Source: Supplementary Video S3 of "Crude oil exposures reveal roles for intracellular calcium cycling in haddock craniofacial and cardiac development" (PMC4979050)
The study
The authors expose Atlantic haddock embryos and larvae to low concentrations of dispersed crude oil from the Heidrun field (Norwegian Sea), then examine heart function, heart shape, head development and gene expression. They also expose zebrafish embryos to the same oil, to compare species and oil sources.

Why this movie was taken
It belongs to the zebrafish comparison. AB-strain embryos were kept from about 50% epiboly in water containing mechanically dispersed, weathered Heidrun blend oil, droplets included, at 50 mg/L (labelled 50 ppm), or in a control without oil. Live embryos are filmed at about 48 hours post fertilization through a stereomicroscope; there is no fluorescent marker and colours report no signal. Two clips play one after the other: first a control embryo (label "Control, 48 hours"), then an exposed embryo (label "50 ppm dispersed Heidrun blend"). Arrows mark the ventricle and the atrium in each. No clock or scale bar is visible in the frames supplied; frame interval is not stated.

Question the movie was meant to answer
How do the shape and beating of the heart compare between a control and an oil-exposed zebrafish embryo?

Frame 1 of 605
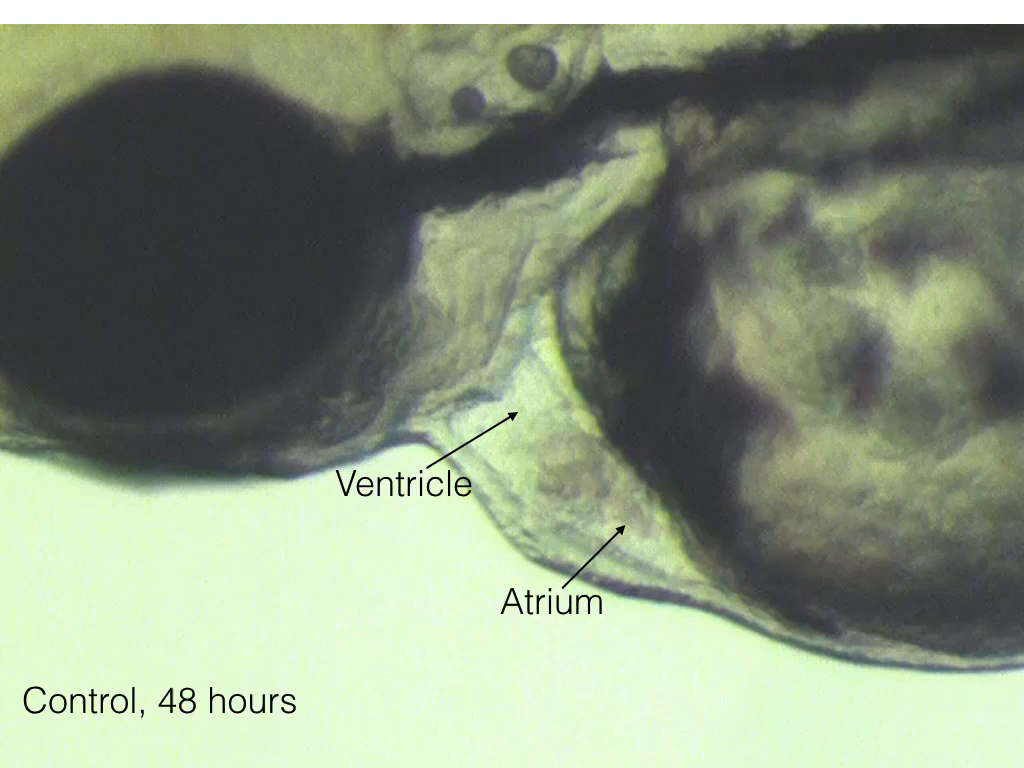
The control embryo's heart is a two-chambered tube packed into the narrow space between head and yolk, the reference state for judging the oil-exposed fish. The head is marked by the pigmented eye and, behind it, the ear vesicle with its two otoliths. In zebrafish at this age, venous blood crosses the yolk into the atrium. Pacemaker cells at this inflow end start a wave of excitation that contracts the atrium, slows at the atrioventricular canal, then contracts the ventricle, ejecting blood toward the gill arches. Each heartbeat depends on calcium entering and being cleared from heart muscle cells, and on potassium currents that repolarize them. In other fish, crude-oil polycyclic aromatics disturb these steps, so the comparison tests whether oil alters rhythm, contraction, looping or fluid balance.

Here the pericardial wall lies close to the heart and the cavity is a slim wedge, so no obvious oedema has built up. Reddish-brown material, probably haemoglobin-bearing blood cells, sits in the atrial region and toward its junction with the ventricle, while the ventricle looks pale. That would fit a filled atrium before it empties into the ventricle, but one still frame cannot establish the beat phase, rate or direction of flow.

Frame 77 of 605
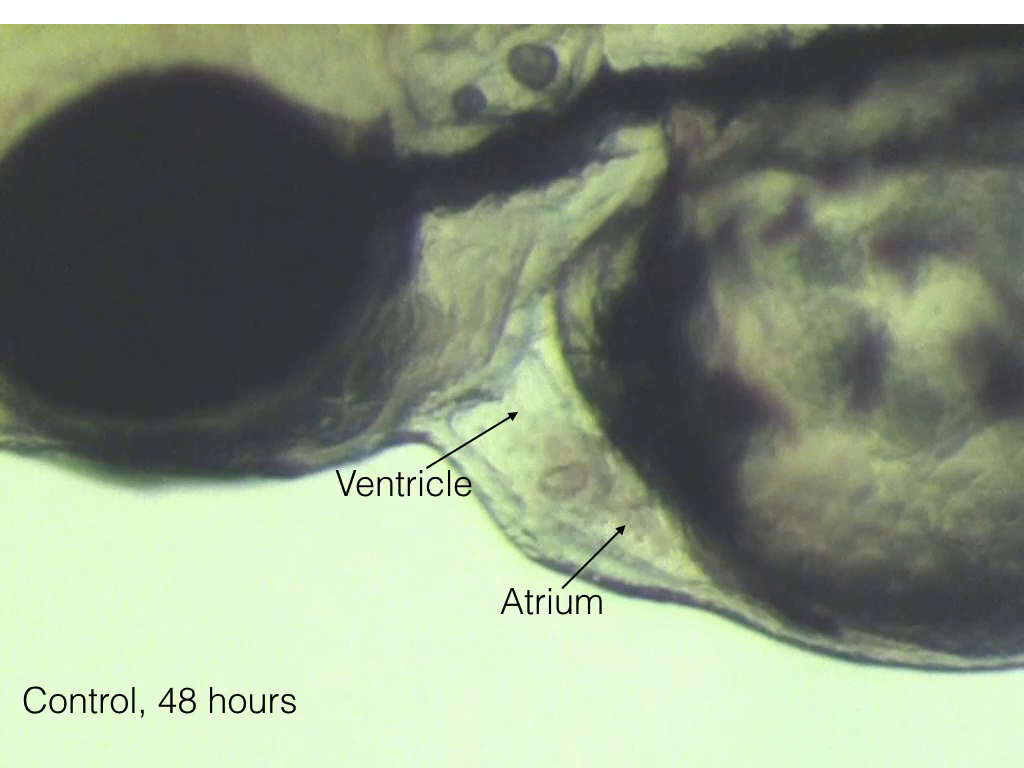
The control heart is pumping, with its two chambers filling in alternation. Blood cells shift from the atrium and chamber junction into the ventricle, leaving the atrium paler, and at other moments the ventricle pales while blood gathers again at the junction and atrium, as it has now. This repeated exchange supports the earlier reading of a filled atrium beside an emptied ventricle, and suggests that atrial contraction loads the ventricle, which then ejects while the atrium refills. The delay in the atrioventricular canal normally separates these two contractions.

A ring-like outline near the junction becomes clearer when the blood thins, probably the canal or overlapping chamber walls seen partly end-on. At this age the canal lacks mature valve leaflets in zebrafish, so its constriction and endocardial cushions help limit backflow. The pericardial wall stays close to the heart, with no fluid build-up.

The exchange recurs evenly, about once every 8.4 frames or some nine beats so far, as expected from a steady pacemaker at the inflow end. Beats per minute cannot be given without the frame interval, and some backflow cannot be excluded.

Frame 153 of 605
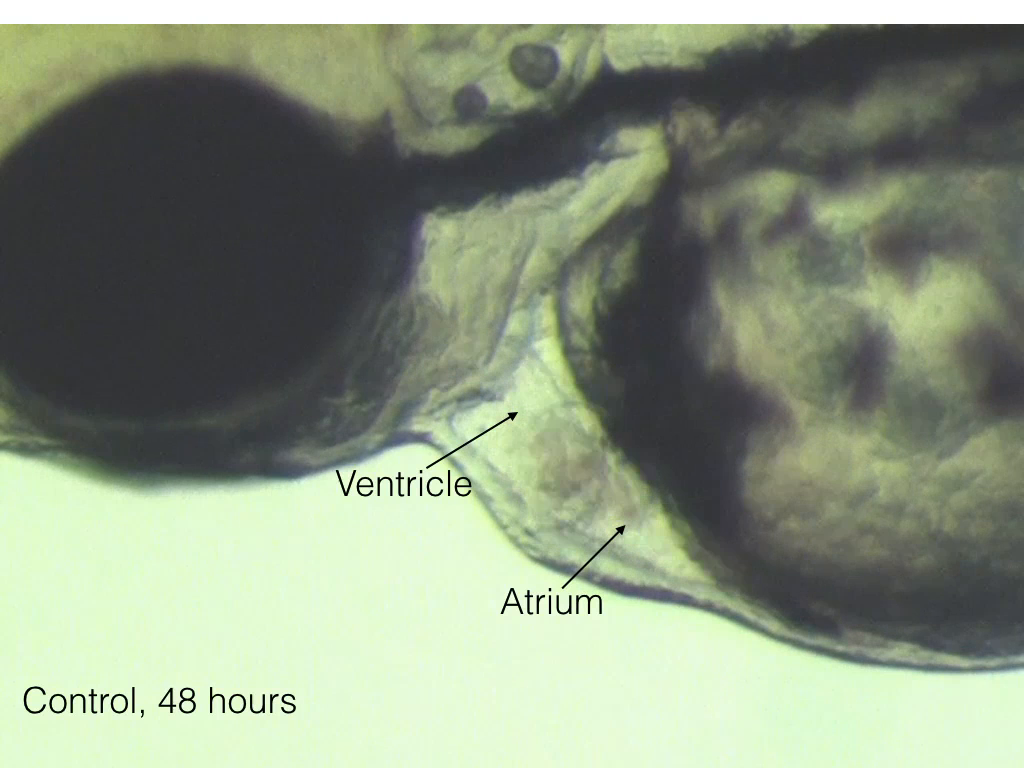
The control heart keeps pumping at an unchanged pace, and each beat now resolves into an ordered passage of blood. Blood cells first tint the atrium; then, as the atrium pales, they gather into a compact, dense patch at the junction; next they tint the ventricle toward its outflow end, which clears while the atrium refills. Because the patch forms once per beat, just when the atrium empties, it is most likely blood that atrial contraction has driven across the canal into the near part of the ventricle. It always disperses within the same beat, so it is neither lasting pooling nor a clot. The current diffuse tint across the junction and atrium belongs to the moment just before that transfer.

Such repeated emptying and refilling implies that the muscle relaxes between contractions, which requires calcium to be pumped back into stores or out of the cell and the membrane to repolarize. The pericardial cavity stays slim, so fluid balance around the heart looks stable. The beats stay evenly spaced, about 8.4 frames apart, so the varied patterns are successive phases of one regular rhythm.

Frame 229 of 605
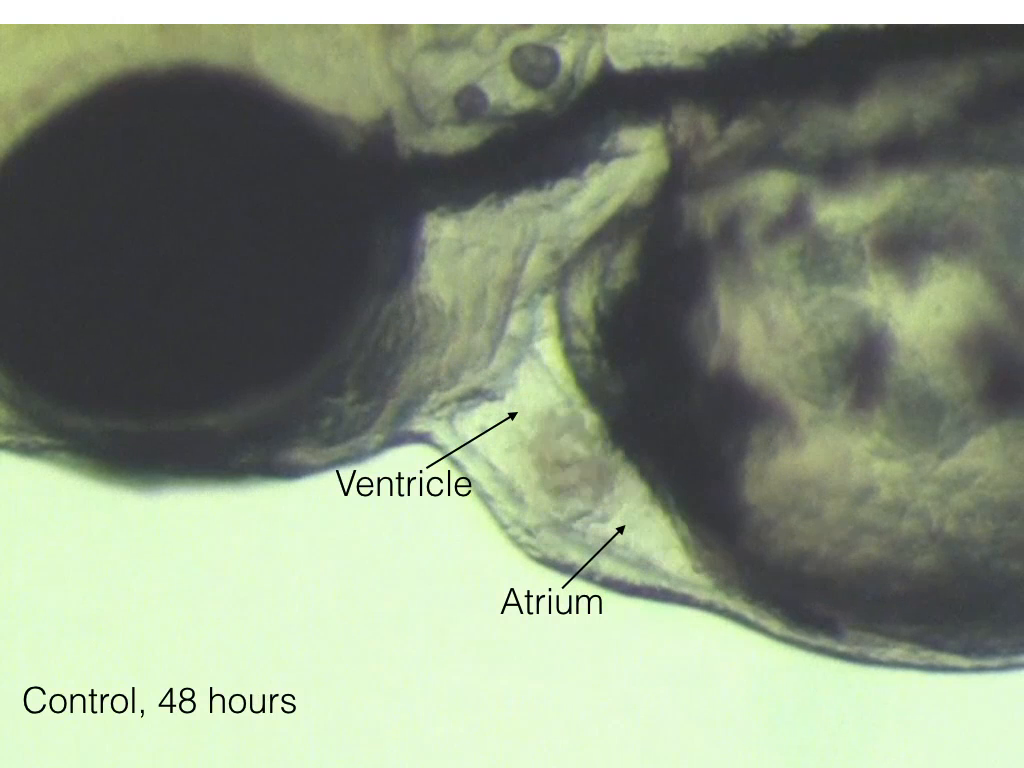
The control heart keeps cycling, and the state of the atrium's inflow end now helps place blood within the beat. When the ventricle clears, blood cells tint the atrium along the yolk, as expected if venous return refills it while the ventricle ejects. At other moments that stretch pales while blood gathers densely at the junction and the adjoining part of the ventricle, probably because atrial contraction has just driven blood forward. The current frame resembles this second state.

The compact patch seen earlier has returned and dispersed again, which supports a recurring phase of filling rather than a clot. Between these extremes, blood tints both chambers, perhaps as one fills before the other has fully emptied; backflow through the valveless canal could look similar.

The chambers still overlap closely and the pericardial cavity stays narrow, so neither pumping nor fluid balance shows a visible decline in this reference embryo.

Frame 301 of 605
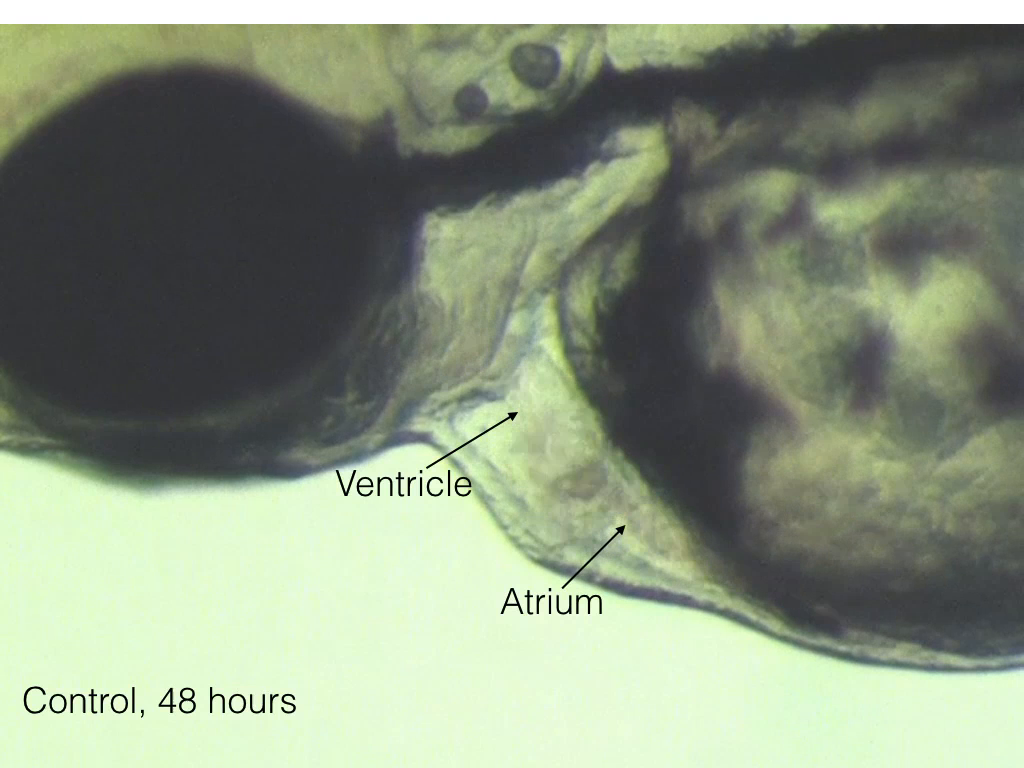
The control heart holds its filling and emptying cycle, and the atrium starts refilling before the ventricle has emptied. With blood cells tinting the ventricle, more blood already lies at the atrium's inflow end along the yolk, while the ring at the junction stands out between the two pools. This fits an atrium that relaxes and takes in venous blood while the later-activated ventricle is still full or ejecting, as conduction delay in the canal would produce.

Later, the ventricle and junction fill densely beside a pale atrium; now the ventricle has largely cleared again and the atrium is diffusely tinted. The small dark outline still at the junction is the ring, which stays through most of each beat while blood thins on either side, so it is probably the canal or overlapping chamber walls. It differs from the larger, dense pool that fills the junction briefly each time the atrium empties.

Beats have stayed evenly spaced, about 36 in all with no pause, so the pacemaker and conduction are steady. The chambers remain closely overlapped, consistent with completed early looping, and the pericardial cavity is still slim.

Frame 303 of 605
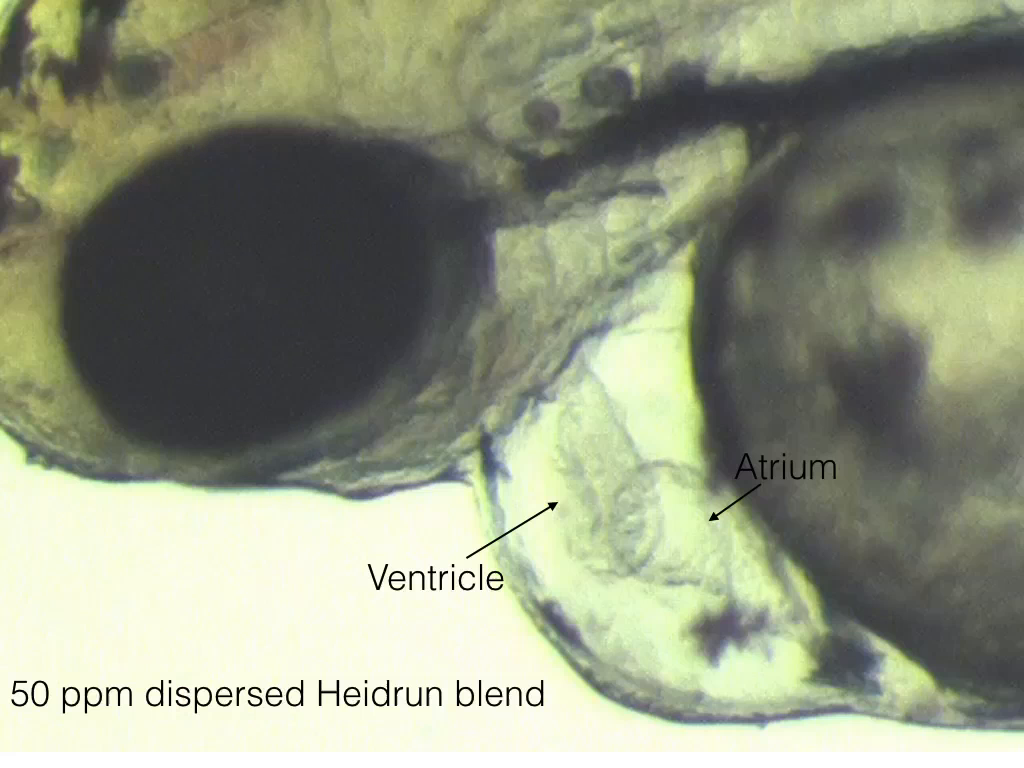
The movie has moved to a different animal, so this is a comparison between embryos and not a change in one heart. In the oil-exposed embryo, fluid has accumulated around the heart: clear space separates the chambers from the head, yolk and outer wall, and the pericardium bulges outward where the control had a slim wedge. This is pericardial oedema. Weak pumping could cause it by raising venous pressure, as could leaky vessels or failure of the skin to keep water out; the swelling may in turn stretch the heart.

The ventricle hangs as a narrow tube from its outflow end under the head, and most of the rounded atrium lies behind it toward the yolk. The chambers overlap only at the junction, so looping has begun but looks incomplete, although tilt could exaggerate this. In zebrafish exposed to another weathered crude oil, late hearts were likewise stretched from head to tail, with a narrow ventricle and a dilated atrium [PMC1315066]. The ventricle may also look slender because it is contracted. Neither chamber shows the control's blood tint, suggesting few blood cells are passing through. In other fish, oil aromatics disrupt calcium cycling and potassium currents in heart muscle; this single frame cannot show how this heart beats.

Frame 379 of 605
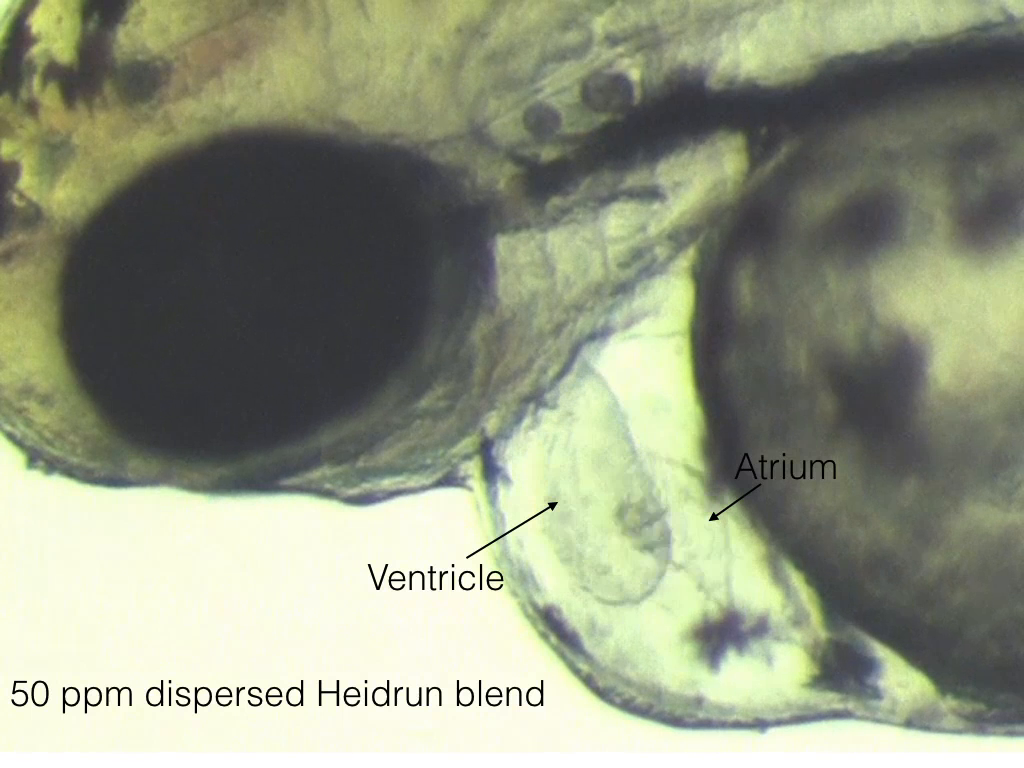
The oil-exposed heart is beating, and its chambers work in sequence on every beat. The ventricle is slender and thick-edged when the atrium is widest; as the atrium shrinks to a compact knob at the junction, the ventricle spreads into a broad, smooth-walled sac, as it is now, just before it narrows again and the atrium refills. Excitation, contraction and relaxation are therefore not abolished, and the canal probably still delays conduction. The slender ventricle seen at first was its contracted state.

The beat recurs evenly, about every 9.0 frames, with no skipped ventricular contraction, close to the control's 8.4. The ventricle's stroke looks modest: it shortens by roughly an eighth of its length and a fifth of its width, which could reflect weak muscle, poor filling or both.

Neither chamber gains the blood tint that the control chambers showed. The heart is probably moving mainly plasma, because red cells are scarce or held up elsewhere, though weak forward flow with fluid sloshing between chambers could look similar. The pericardial swelling persists unchanged, and the atrium's yolk-side end stays anchored across it, so the heart may be stretched.

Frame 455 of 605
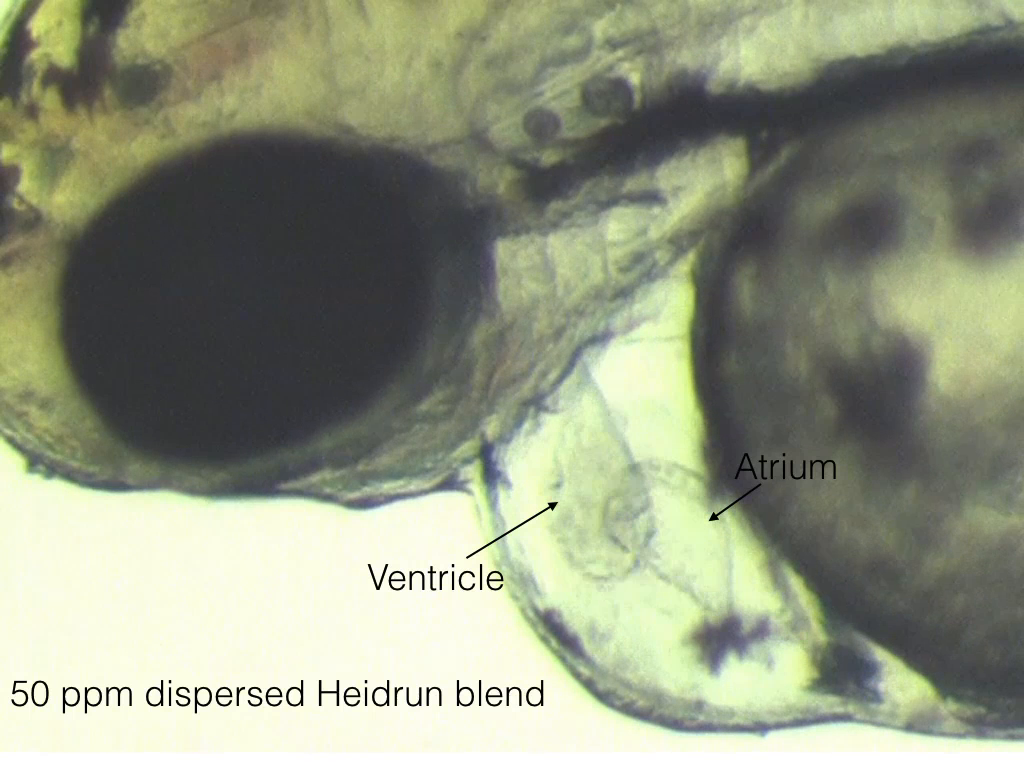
The oil-exposed heart keeps cycling, with the two chambers changing in opposition. When the ventricle is at its broadest, the atrium has collapsed around a folded knot at the junction; as the ventricle narrows and its tip draws up toward the outflow end, the atrium rounds out again, as now. Intermediate states, with the ventricle partly narrowed and the atrium partly open, fit the atrium refilling while the ventricle ejects. The knot opens into an oval as the atrium widens, so it is probably the canal and bunched atrial wall, not trapped blood.

The ventricle clearly changes size, so contraction has not failed outright, yet no blood tint accompanies its filling. Size changes alone cannot separate forward flow from sloshing through the canal. The atrium's yolk-side end stays fixed while its junction end moves: its lower wall bows outward when the atrium is full and pulls into a straight, taut line once it has emptied. That supports tethering across the swollen cavity. The oedema is unchanged. Each atrial contraction is followed by a ventricular one at an even 9-frame spacing, with no dropped beats, so conduction block is not what limits this heart.

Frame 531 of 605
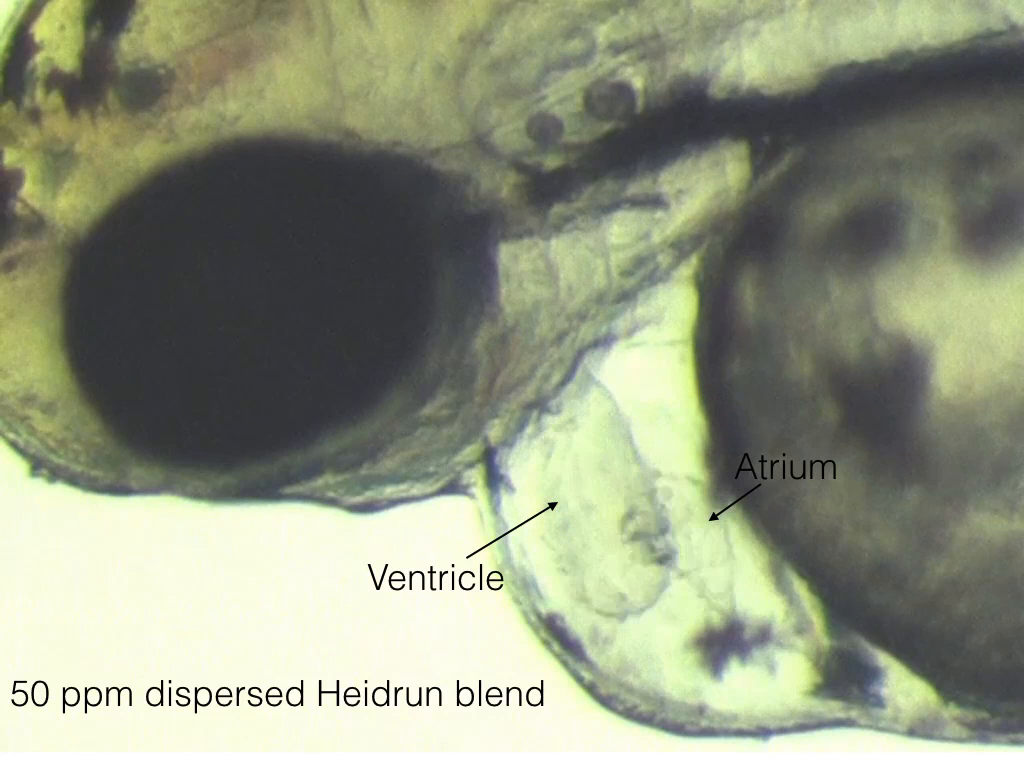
The oil-exposed heart fills its ventricle mainly through atrial contraction. The briefly glimpsed state with both chambers open follows directly on the narrow-ventricle, wide-atrium state: the atrial wall thickens and draws in while the ventricle is already widening, so the atrium is pushing fluid into a relaxing ventricle. The ventricle then lengthens until the atrium has collapsed into a dense knot at the junction, as now, with the ventricle at its broadest. Nearly all of its expansion falls within the atrium's contraction, leaving little sign of a separate passive filling phase.

The same sequence returns every 9 frames with nearly the same ventricular excursion, so excitation still reaches both chambers and calcium is still cleared well enough for them to relax. That argues against conduction block, a silent ventricle or progressive failure over this clip, but not against a weak stroke. The ventricle fills without visible blood tint, so useful output remains uncertain. The thin strands from knot to yolk side are probably the emptied atrium and inflow end stretched across the cavity, whose oedema is unchanged.

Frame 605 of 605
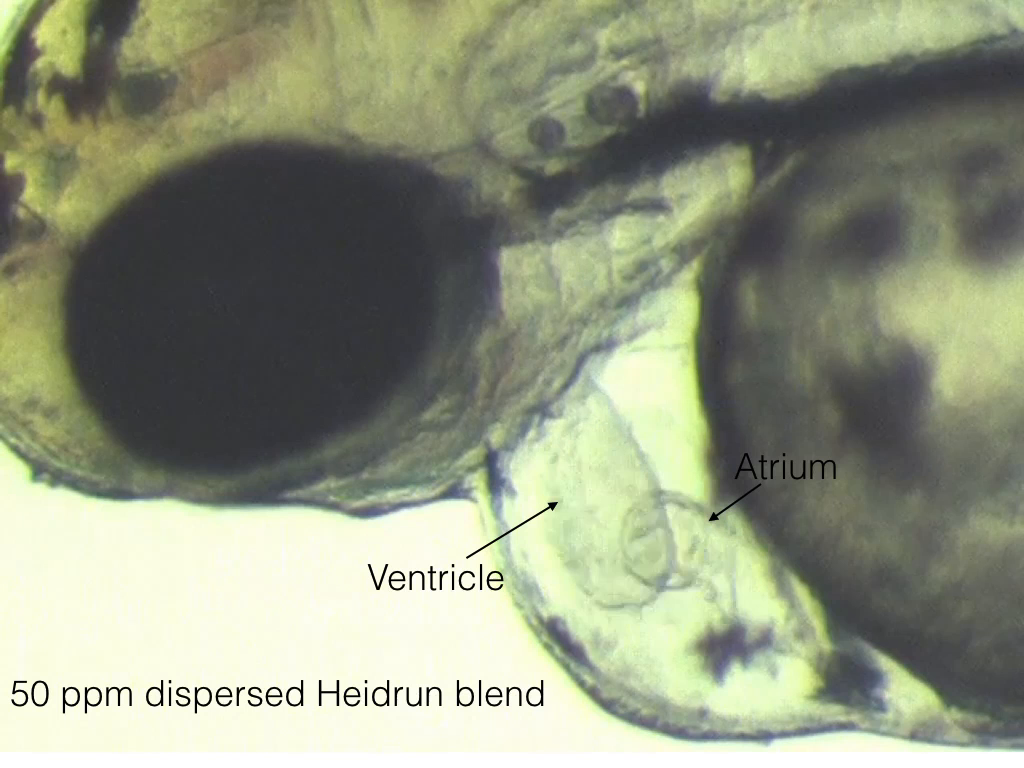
The oil-exposed heart ends the movie still beating in sequence, now with the atrium partway through contraction. The atrium's wall has drawn in to a small, thick outline beside the junction while the ventricle lies broad and relaxing, as expected when shortening muscle pushes fluid through the canal. When the ventricle contracts into its narrow, thick-edged state, the atrium is wide and thin-walled again. The oval at the junction is probably where the chambers overlap in side view, because its two sides continue into the atrial and ventricular walls; it shrinks into the knot as the atrium empties.

Compared with the control, this embryo keeps a regular, coordinated beat but has marked pericardial oedema, a heart stretched across the swollen cavity with incomplete looping, a modest ventricular stroke, and almost no visible blood cells in its chambers. Its cycle of about 9.0 frames is only slightly longer than the control's 8.4, provided both clips were recorded at the same rate. Poor circulation therefore fits weak filling or ejection better than a failure of rhythm. Weak pumping could cause the oedema or result from it, and one embryo cannot separate them.

